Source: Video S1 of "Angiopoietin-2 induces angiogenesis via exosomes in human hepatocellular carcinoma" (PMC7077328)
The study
The authors isolate exosomes (small extracellular vesicles) from human hepatocellular carcinoma cell lines, add them to cultured human umbilical vein endothelial cells (HUVECs), and examine what the exosomes' angiopoietin-2 (ANGPT2) does in and to the recipient cells.

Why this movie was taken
To follow exosomal ANGPT2 directly in live recipient cells. HUVECs were transfected for 48–72 h with a plasmid expressing Rab11-EGFP (green; Rab11 is a small GTPase used here as a marker of the cell's recycling pathway), then cultured for 12 h with exosomes from Hep3B cells expressing ANGPT2-mCherry. Red is therefore ANGPT2-mCherry that came from the Hep3B exosomes; yellow or orange is overlap of red and green. Single merged fluorescence panel from live imaging, with a white arrow added by the authors; the text does not explain the arrow. The frame interval and total duration are not stated, and no clock or scale bar is visible in the frames seen.

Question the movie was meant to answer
How does the exosome-derived ANGPT2 signal behave over time in live HUVECs, and how is it positioned relative to Rab11?

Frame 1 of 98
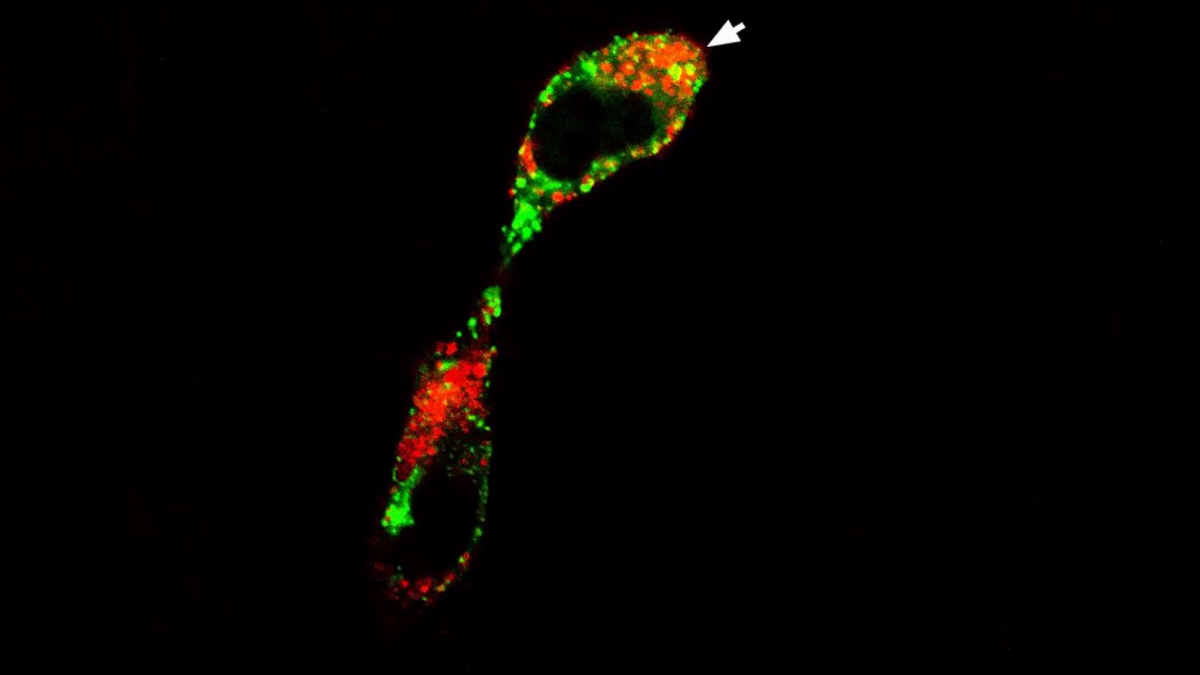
These two endothelial cells have already taken up tumour-cell cargo: after 12 h with Hep3B exosomes, both hold many ANGPT2-mCherry puncta in the cytoplasm around a nucleus that excludes both markers. HUVECs make their own ANGPT2 and store it in Weibel-Palade bodies, but only the exosome-delivered protein is tagged here. In other cells, internalised exosomes usually enter endosomes, from which cargo can go to lysosomes for degradation or return to the surface through Rab11-positive recycling endosomes. The movie asks which way this ANGPT2 goes, and whether it travels with Rab11.

At the start, the two cells sort the markers differently. In the upper cell, ANGPT2 is concentrated at the pole facing away from its neighbour, next to the arrow, where many puncta overlap with or touch Rab11 vesicles; more mixed puncta line the cell edge. Its tapered process toward the neighbour is filled mainly with Rab11 vesicles. In the lower cell, ANGPT2 forms a dense cluster beside the nucleus with little Rab11 overlap, probably late endosomes or lysosomes, where mCherry can persist because it resists acid and proteases. Overlap in one still cannot separate shared compartments from crowded neighbours; puncta moving together, or leaving the cell, would be stronger evidence for recycling.

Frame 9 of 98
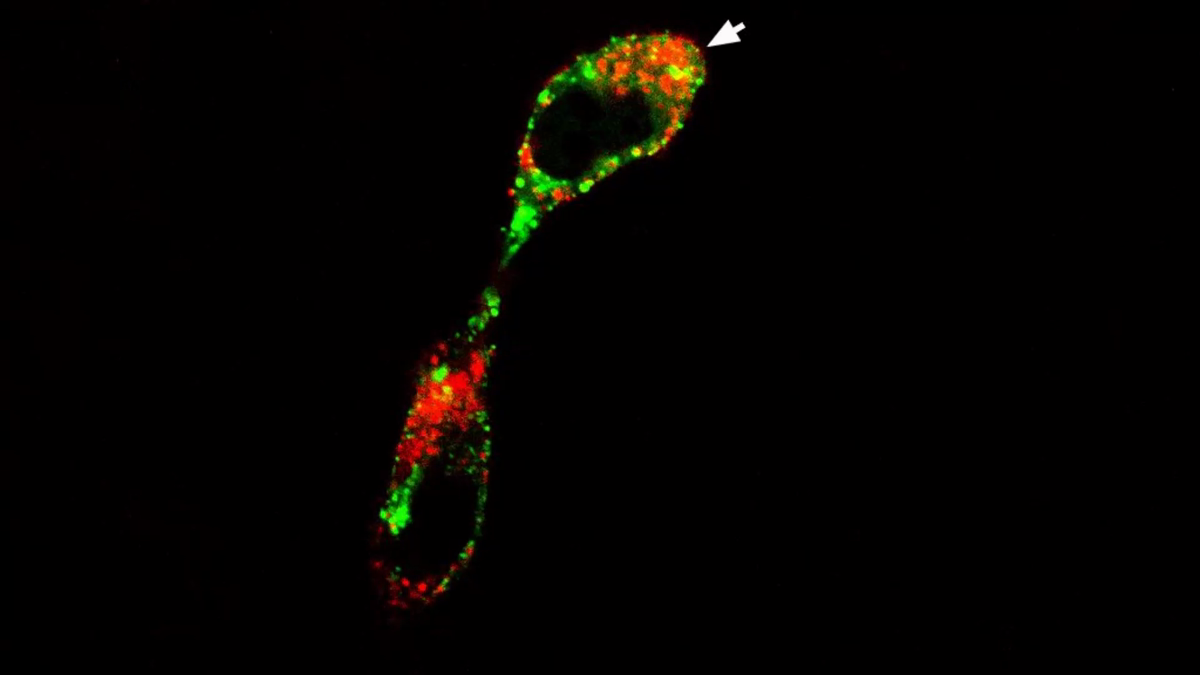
Both cells keep their overall arrangement while the endosomes within it jostle and regroup, so the cargo sits in a live, mobile endosomal system. The clearest change is in the lower cell: a compact Rab11 body brightens at the end of the ANGPT2 cluster nearest the neighbouring cell, and a small mixed spot just inside the cluster becomes prominent, then weakens again. The ANGPT2 around them loosens into more distinct clumps. Rab11 vesicles may be gathering or docking against cargo-filled endosomes here, but membranes moving through the optical section would look similar, and neither fusion nor transfer of ANGPT2 is resolved.

In the upper cell, puncta at the arrowed pole shift among themselves, yet ANGPT2 stays concentrated there. Several mixed puncta along the cell edge hold their places, which makes chance crossing less likely for these, though two tethered neighbours remain possible. No ANGPT2 punctum is seen leaving either cell, so recycling to the outside is still untested.

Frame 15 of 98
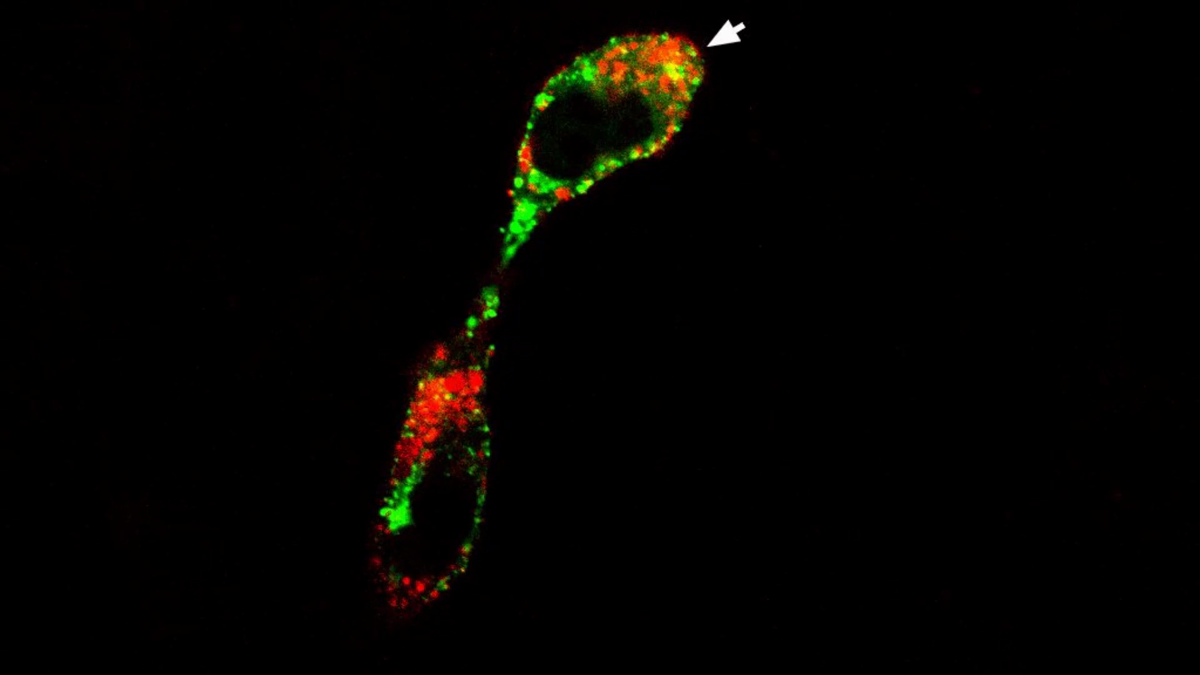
The Rab11 body beside the lower cell's ANGPT2 cluster was a short-lived encounter. It first becomes more compact while still sitting against the cargo, then is gone from that spot by the end of the interval, with the last loss abrupt. The mixed spot inside the cluster had already faded. ANGPT2 stays behind as rounder, more separate clumps with only small patches of overlap, so there is no sign that the Rab11 compartment carried off a visible share of it. The body most likely moved out of the optical section or broke into smaller carriers. Fusion with the cargo endosomes is less supported, since no equally bright mixed structure replaces it. This weakens my earlier suggestion of docking, at least as a stable arrangement.

The upper cell keeps its ANGPT2-rich pole and some mixed puncta along its edge, while Rab11 still fills its process. One of the edge puncta that looked fully mixed now begins to show two sides, ANGPT2 facing the nucleus and Rab11 facing the cell surface. That favours two tethered neighbours over one shared compartment, at least for this punctum. No ANGPT2 release is visible.

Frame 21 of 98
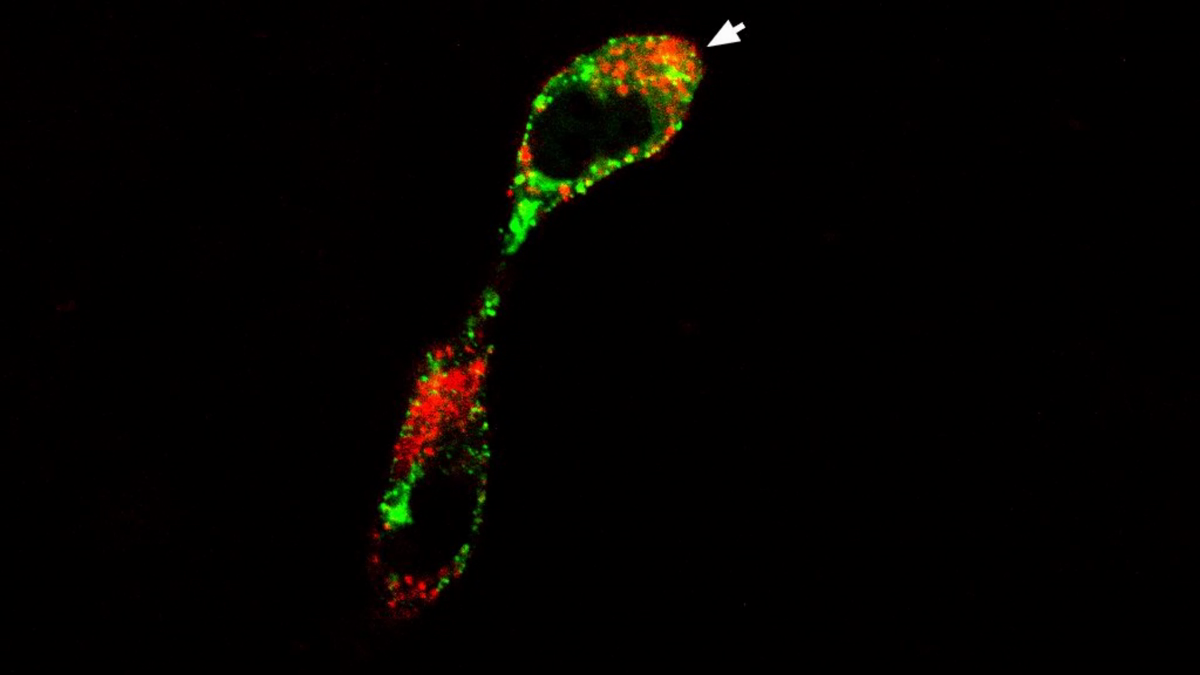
The lower cell is breaking up its store of exosomal ANGPT2. The large rounded clumps at the end nearest the neighbour hold at first, then shrink, and by the end the cluster is finer-grained, with small puncta scattered toward the neck. Late endosomes probably separate or divide here as motors pull them along microtubules, though clumps drifting out of the optical section would look similar.

Rab11 does not take over this cargo. The few mixed spots within the cluster fade, while small Rab11 vesicles become more evident along its outer margin, mostly beside ANGPT2 rather than on it. The persistent Rab11 body next to the nucleus, probably the recycling compartment, remains almost free of ANGPT2. Dispersal therefore cannot yet be read as entry into recycling.

The upper cell keeps its mixed, ANGPT2-rich pole. On its edge, the two-sided punctum comes fully apart into an ANGPT2 body against the nucleus and a separate Rab11 vesicle at the surface, so this was two compartments in contact, or one that has just divided. No ANGPT2 release is visible.

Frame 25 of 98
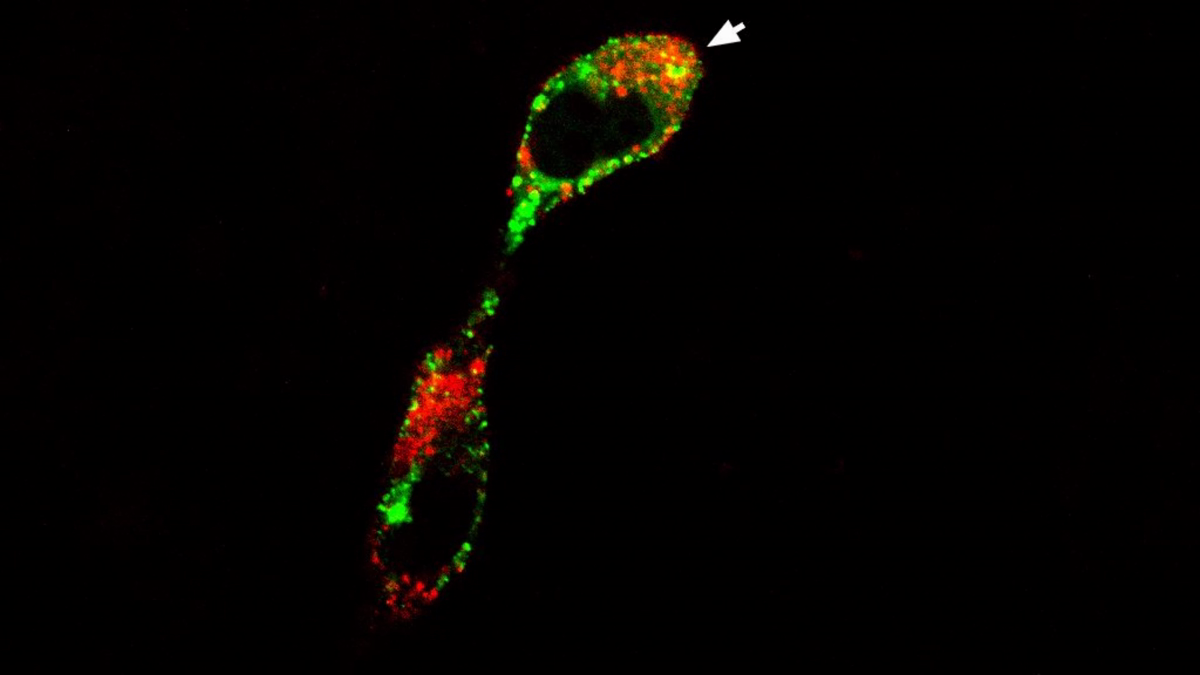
The upper cell is regrouping its Rab11 membranes where they meet exosomal ANGPT2. At the arrowed pole, a looser mixed patch gathers into a compact, almost ring-like structure with strong overlap. This could be an enlarged endosome carrying Rab11 on its membrane with ANGPT2 inside, or several vesicles clustered too closely to resolve. In the process toward the neighbour, the nearly continuous Rab11 mass separates into rounder vesicles, probably recycling tubules rounding up or dividing. They remain largely free of ANGPT2, and none is seen crossing the thin bridge to the lower cell.

The lower cell's ANGPT2 stays clustered and looks no more dispersed than before, so the break-up I described looks more like reversible regrouping than one-way dispersal. Small mixed spots appear at its margin, but most Rab11 vesicles still sit beside the cargo. Local contact with Rab11 is better supported than recycling, since no ANGPT2 is seen leaving either cell.

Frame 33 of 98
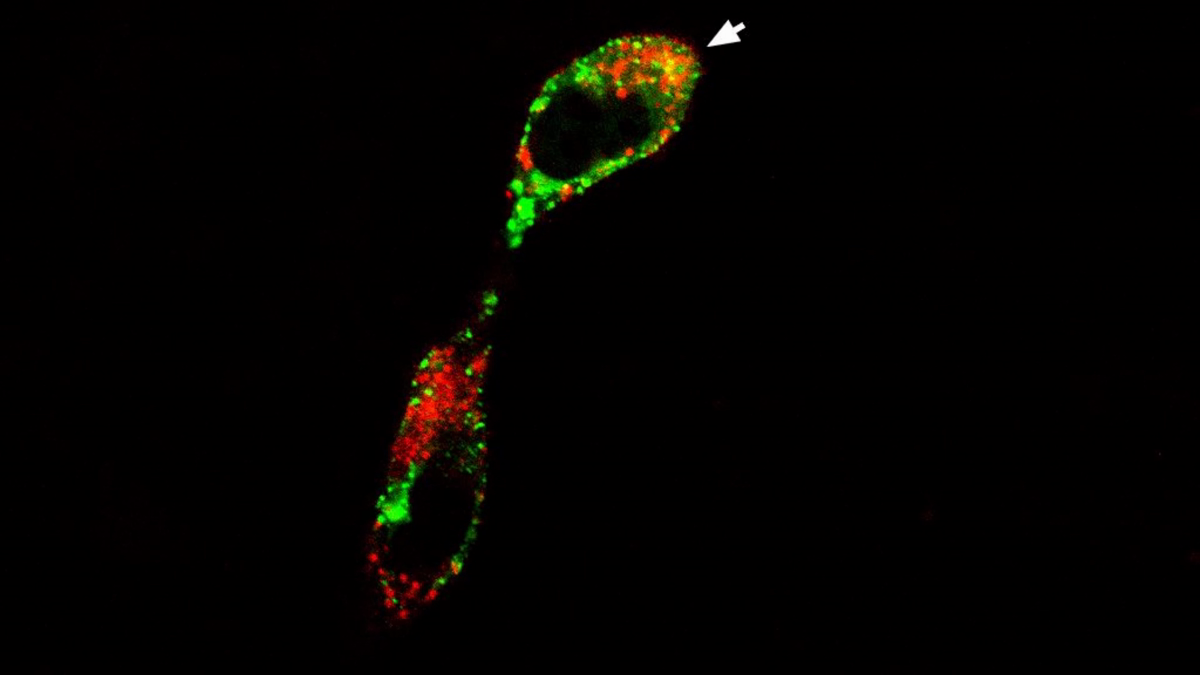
The upper cell's compact mixed structure at the arrowed pole does not last: it stays bright for most of the interval, then loosens into a broader patch where ANGPT2 and Rab11 still overlap. This favours a temporary cluster of vesicles over the single enlarged endosome I suggested, although a ring tilting out of the optical section would look similar. Several larger ANGPT2 bodies around this cell's nucleus barely move while the Rab11 beads along its lower edge rearrange, so Rab11 membranes appear more mobile than these cargo stores.

Both cells withdraw Rab11 from the thin bridge. The Rab11-filled tip of the upper cell's process rounds up and pulls back, the faint Rab11 signal in the bridge all but disappears, and the neck of the lower cell loses about 40% of its Rab11 signal while the cell as a whole keeps its level. Membrane is probably moving back into the cell bodies, or the neck is leaving focus; no ANGPT2 crosses.

In the lower cell, the ANGPT2 cluster again becomes granular, with small Rab11 vesicles at its margin and a few overlapping it. The perinuclear Rab11 body remains nearly cargo-free. Contacts thus form and dissolve without visible net transfer, and no ANGPT2 release is seen.

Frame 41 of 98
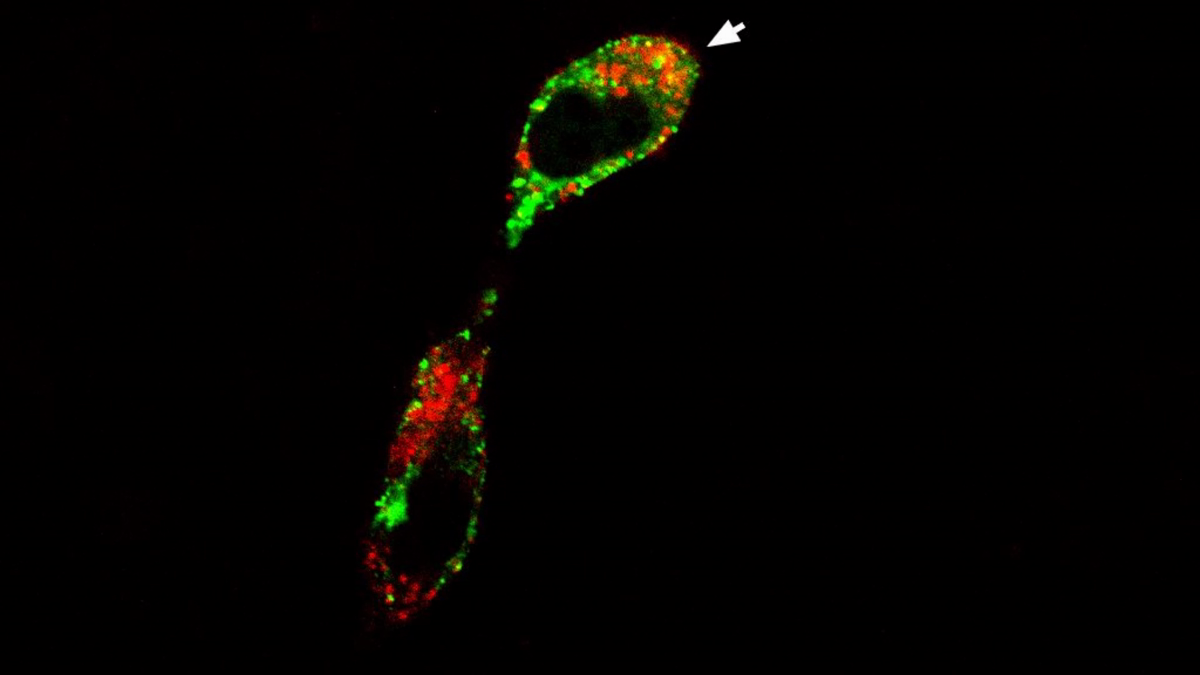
The lower cell is drawing its exosomal ANGPT2 back together. Scattered puncta on the neck-facing side thin out while the cluster's centre becomes denser and more continuous, with most of this change late in the interval. This supports reversible regrouping rather than steady dispersal, probably by motors moving endosomes along microtubules, although some puncta may simply have left the optical section. Rab11 vesicles remain as separate dots around the margin, and the perinuclear Rab11 body still holds little ANGPT2, so gathering the cargo does not bring it into that compartment.

In the upper cell, the mixed patch at the arrowed pole separates into larger ANGPT2-rich clumps with discrete Rab11 spots on or between them. Overlap persists but its pattern changes, as expected if Rab11 vesicles repeatedly contact the cargo endosomes; shared membranes remain possible. On the curved edge below the pole, a compact punctum carrying both markers brightens beside an ANGPT2 body, a small and well-defined site where some cargo may share a Rab11 membrane. Rab11 in the process shifts from round beads to smaller, irregular, touching vesicles, so its earlier rounding was not lasting. No ANGPT2 is seen crossing the bridge or leaving either cell.

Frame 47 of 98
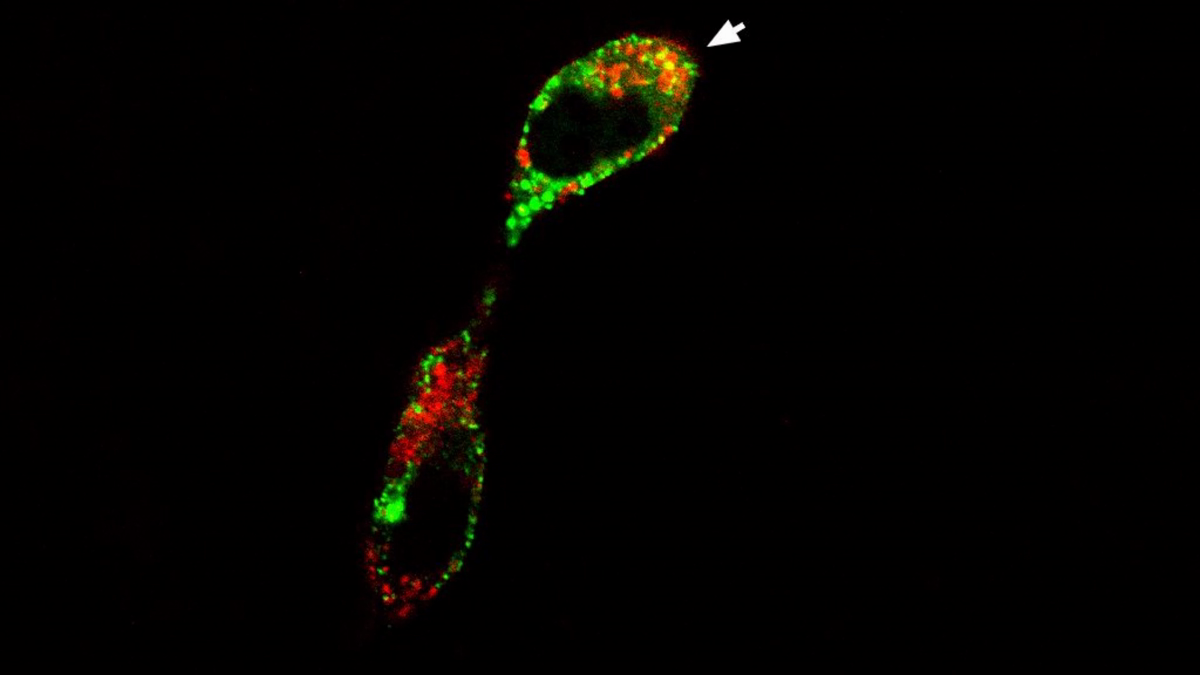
The lower cell is rearranging its Rab11 membranes around the exosomal ANGPT2 store, not loading them visibly with it. Separate Rab11 dots along the outer margin of the cluster near the neck gradually gather into a short curved chain, while the ANGPT2 beside them becomes patchier again. The chain is probably several vesicles lined up, or a recycling tubule, and it stays largely free of cargo. The Rab11 pair in the neck fades early without visibly passing into the bridge, so it probably drifted out of focus or dispersed.

In the upper cell, overlap at the arrowed pole concentrates again into bright compact spots among ANGPT2-rich clumps. Its return at the same site supports repeated local contact between the two compartments, though shared membranes remain possible. Rab11 in the process separates once more into round beads, mostly late in the interval, so that change also appears reversible. No ANGPT2 release or transfer between cells is visible.

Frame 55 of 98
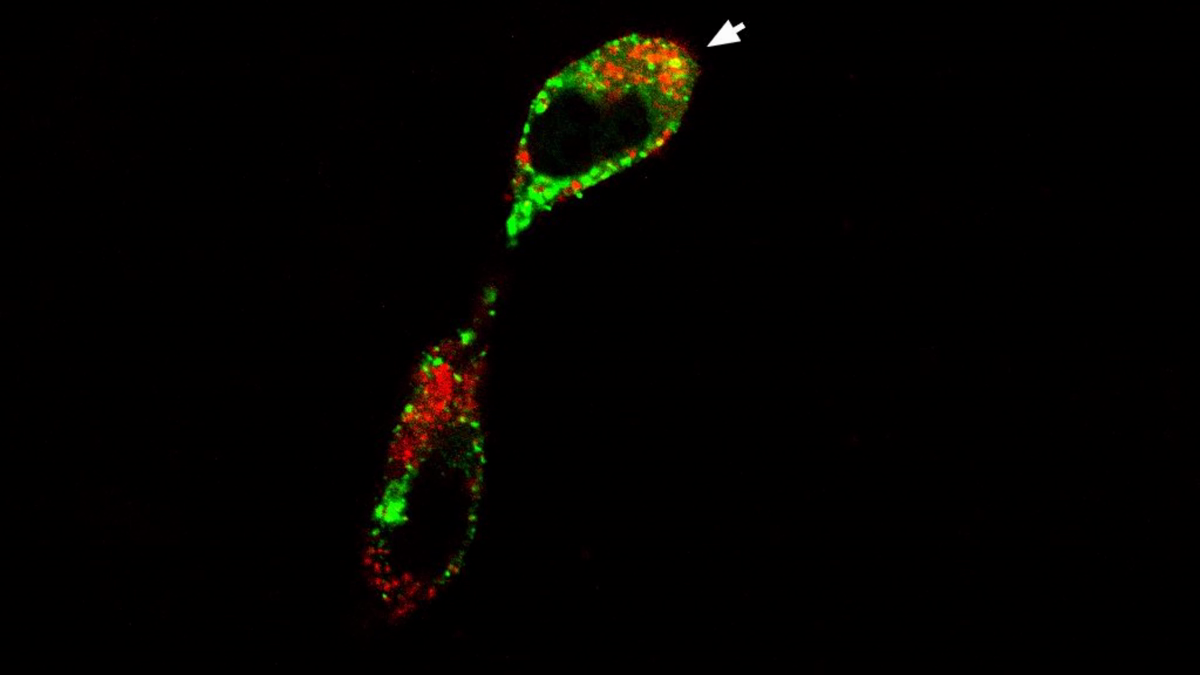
The lower cell is gathering Rab11 membranes at the base of its neck, away from most of the exosomal ANGPT2. Small Rab11 dots there first form a short elongated structure, then a compact body that persists to the end of the interval. This is probably vesicles clustering or a recycling tubule shortening, though membrane entering the optical section could contribute. It carries little visible ANGPT2 and does not cross the bridge. The curved Rab11 chain beside the cargo breaks into separate dots, so it was temporary too, and a mixed spot at the cluster's outer margin appears only briefly. Meanwhile the ANGPT2 nearest the neck condenses into a denser core, again without filling with Rab11.

In the upper cell, Rab11 beads in the process merge into an irregular, nearly continuous mass, repeating the earlier reversible change. At the arrowed pole the bright mixed spots weaken late while ANGPT2 remains, which fits changing contacts better than stable shared membranes. No ANGPT2 release is visible.

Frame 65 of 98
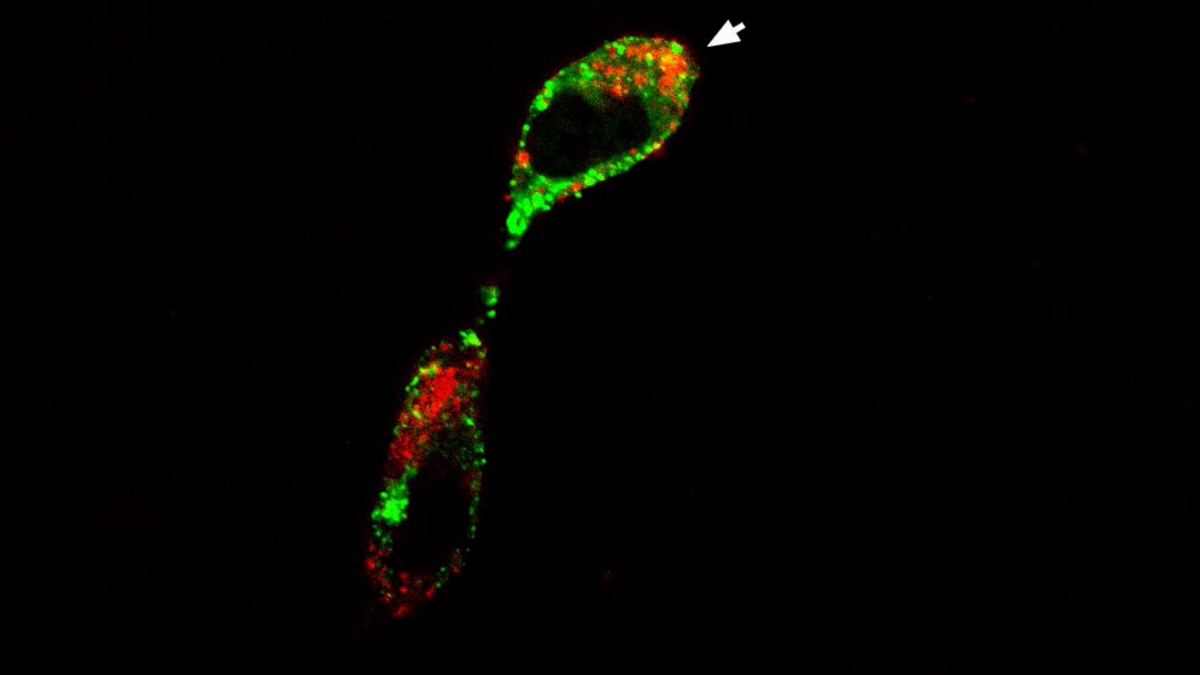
The lower cell is bringing Rab11 membranes into closer contact with the edge of its exosomal ANGPT2 store. Small overlapping patches appear midway along the neck-facing outer margin and persist to the end of the interval, so this contact outlasts the brief mixed spot I noted there before. Vesicles may be docking on cargo endosomes, or a little ANGPT2 may be entering Rab11 membranes; stacked neighbours would look the same. The cluster's dense core stays almost free of Rab11. The Rab11 body at the base of the neck persists and becomes larger and more irregular, while the pair in the neck, visible again, brightens in place without crossing the bridge.

In the upper cell, Rab11 at the tip of the process resolves late into a ring, probably an enlarged endosome or a looped tubule, with no ANGPT2 evident inside. At the arrowed pole, ANGPT2 gathers into larger clumps with fewer Rab11-rich spots, and the remaining overlap is no more than crowding would give. On the curved edge below the pole, a mixed punctum stays put, and a dim fringe of ANGPT2 lies just beyond the line of Rab11 vesicles beside it. Cargo may lie at or outside the cell surface there, but the fringe is faint and could be out-of-focus signal. No detached punctum is seen.

